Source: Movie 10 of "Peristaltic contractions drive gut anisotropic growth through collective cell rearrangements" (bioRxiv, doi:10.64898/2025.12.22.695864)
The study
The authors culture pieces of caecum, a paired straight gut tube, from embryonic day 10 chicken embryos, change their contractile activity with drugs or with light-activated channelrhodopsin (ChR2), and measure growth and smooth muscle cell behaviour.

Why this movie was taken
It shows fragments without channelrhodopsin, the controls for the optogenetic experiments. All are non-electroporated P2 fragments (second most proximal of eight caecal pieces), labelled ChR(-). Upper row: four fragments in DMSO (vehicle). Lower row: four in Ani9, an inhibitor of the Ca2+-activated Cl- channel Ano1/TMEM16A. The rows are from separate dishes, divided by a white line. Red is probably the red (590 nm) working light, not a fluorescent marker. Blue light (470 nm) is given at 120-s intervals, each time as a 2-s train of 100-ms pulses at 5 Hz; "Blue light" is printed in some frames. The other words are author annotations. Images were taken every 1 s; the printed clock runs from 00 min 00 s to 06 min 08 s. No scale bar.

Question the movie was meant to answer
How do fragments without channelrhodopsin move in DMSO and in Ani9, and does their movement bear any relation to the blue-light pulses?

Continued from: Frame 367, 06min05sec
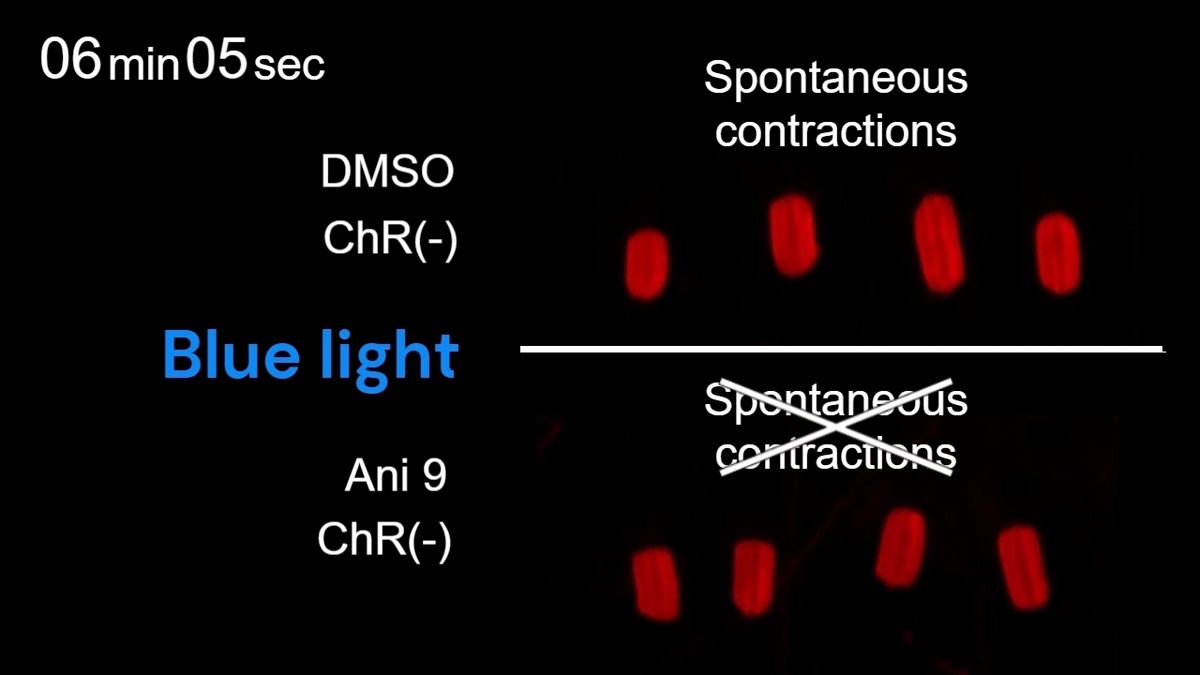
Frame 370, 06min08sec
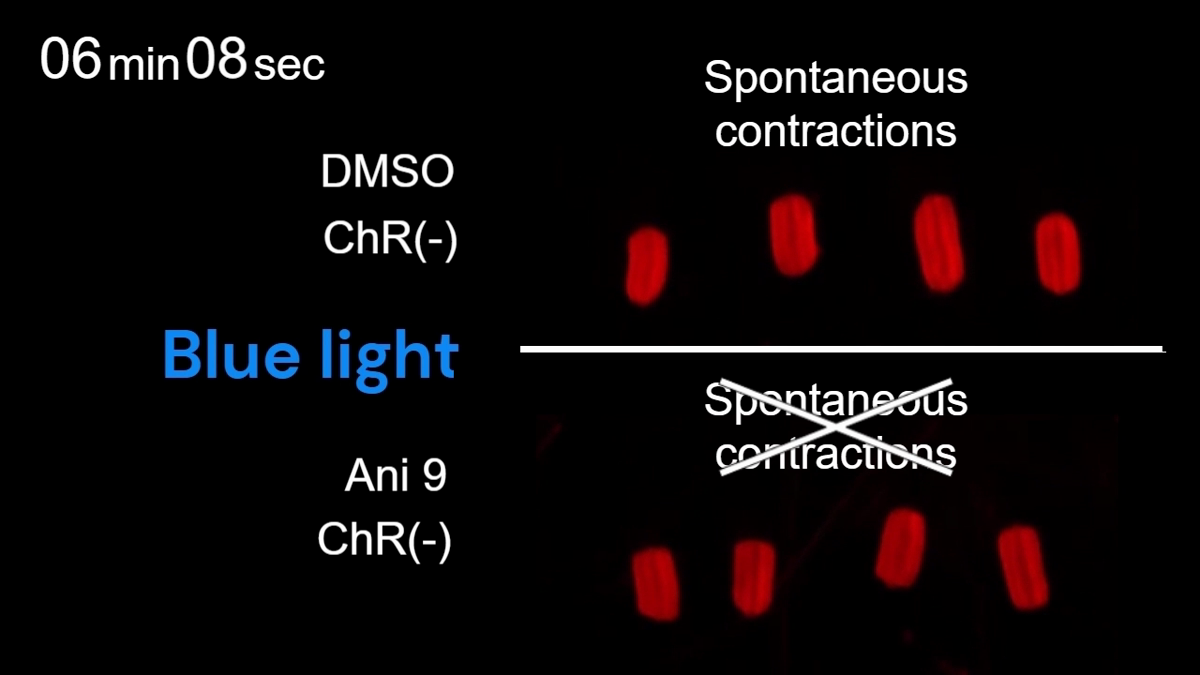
The left-hand DMSO fragment has fired again after a pulse, so light sensitivity or heating stays a live explanation. It starts to lengthen at 366 s, one second after the label, and at 368 s is about 10% longer than just before, slimmer and slightly bent. The squeeze starts at the end facing the Ani9 dish and is travelling towards the other end, as in most of its dark beats, and it is still growing when the record stops.

Three of its eight visible beats have begun within three seconds of a "Blue light" label, after three of the four pulses. With beats this frequent that match is uncommon by chance, but the other five came in the dark with the same size and travelling form. Light might nudge a pacemaker already near threshold, or an irregular rhythm may have lined up with the pulses. Shifting the pulse times could separate these.

The other three DMSO fragments do not visibly respond, so light is not a general trigger without channelrhodopsin. All four Ani9 fragments stay still to the end, consistent with Ano1-dependent contraction, though a late response to this pulse would be cut off.

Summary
Each DMSO fragment behaves as a self-contained contractile tube. A pacemaker within the piece probably starts each beat through Ano1, and circular smooth muscle squeezes in a ring that travels along the tube, usually in about three to seven seconds. The tube slims and lengthens by about 12 to 16% at most over its starting length, then loses half of that in some four seconds. The movie shows these shape changes, while the channel, Ca2+ and myosin steps are known from other guts.

The right-hand fragment begins a beat at 4 s, before the first light label, and makes eight in all. The left-hand one is silent until 125 s, then also makes eight; the second and third make about 13 and 10. Intervals are irregular, from about 10 to 77 s, often as close pairs, and most beats fall in the dark. The squeeze usually starts at the same end in a given piece: the end away from the Ani9 dish in the second and right-hand fragments, the opposite end in the third. The left-hand fragment usually starts at the end facing that dish but reverses at 250 and 309 s.

The four Ani9 fragments stay within 1% of their length throughout 368 s, as expected if Ano1 is needed to start contraction. Isolated caecal fragments are known to reveal their own rhythms (PMC11903454).

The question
Largely answered. DMSO fragments contract spontaneously and Ani9 fragments do not, by the same measurement that detects every DMSO beat. In three DMSO fragments movement bears no consistent relation to light: beats overlapping the first and third labels had started beforehand, and most others fall far from a pulse. Ani9 fragments show no response to the first three pulses, and none up to 368 s after the fourth.

The left-hand DMSO fragment leaves some doubt. It was still at the first pulse but began beats at 125, 248 and 366 s, within three seconds of the next three labels. It also beat at 153, 206, 266, 309 and 329 s without a pulse. Its post-pulse beats look like its dark ones, whereas channelrhodopsin fragments in Ani9 (Movie 11) lengthen by 13 to 19% within one second at every pulse. In an earlier study, chick hindgut without channelrhodopsin made no extra waves under focal blue light (PMC10245550).

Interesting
1. Three of the left-hand fragment's eight beats follow pulses. Shifting its record randomly in time reproduces such a match in well under one in a hundred trials, though it was picked as the most striking of four. Native photosensitivity or slight heating could advance a pacemaker near threshold; in adult mouse colon, however, blue light with added retinal relaxes muscle (PMC8716924). I have low confidence in a light effect. Randomly timed pulses, dark controls and matched heating would test it.

2. Circular squeezes lengthen the tube and recoil is quick at first but slow to finish. The left-hand fragment, 36 s after a beat, is still about 4% longer and slightly slimmer than before its first one, while Ani9 fragments change by less than 1%. This may be unfinished recoil rather than growth. In chick gut, circular squeezing has been shown to stretch the wall lengthwise (PMC8206791), so repeated stretch might aid elongation through cell rearrangement, division or matrix remodelling; that link is a guess here. Long-term tracking of labelled muscle cells, with beating blocked or imposed, would test it.

3. The waists and bends, as in the second fragment at 178 and 225 s and the third at 241 and 357 s, are peristaltic waves in transit. A beat that follows another within about 10 to 20 s often adds less length, and some waves slow and die partway, as in the second fragment at 241 and 311 s, so the muscle probably needs time to recover. I am confident of the travel, less so of the cause. Fast Ca2+ imaging with gap-junction blockers could locate origins, and show whether Ani9 stops the Ca2+ events or only their spread.

4. Beats in different DMSO pieces start within two seconds of one another somewhat more often than random shifting predicts, for example at 203 to 205 s. The evidence is weak. Fluid movement or shared handling could link them, and fragments in separate wells would test it.

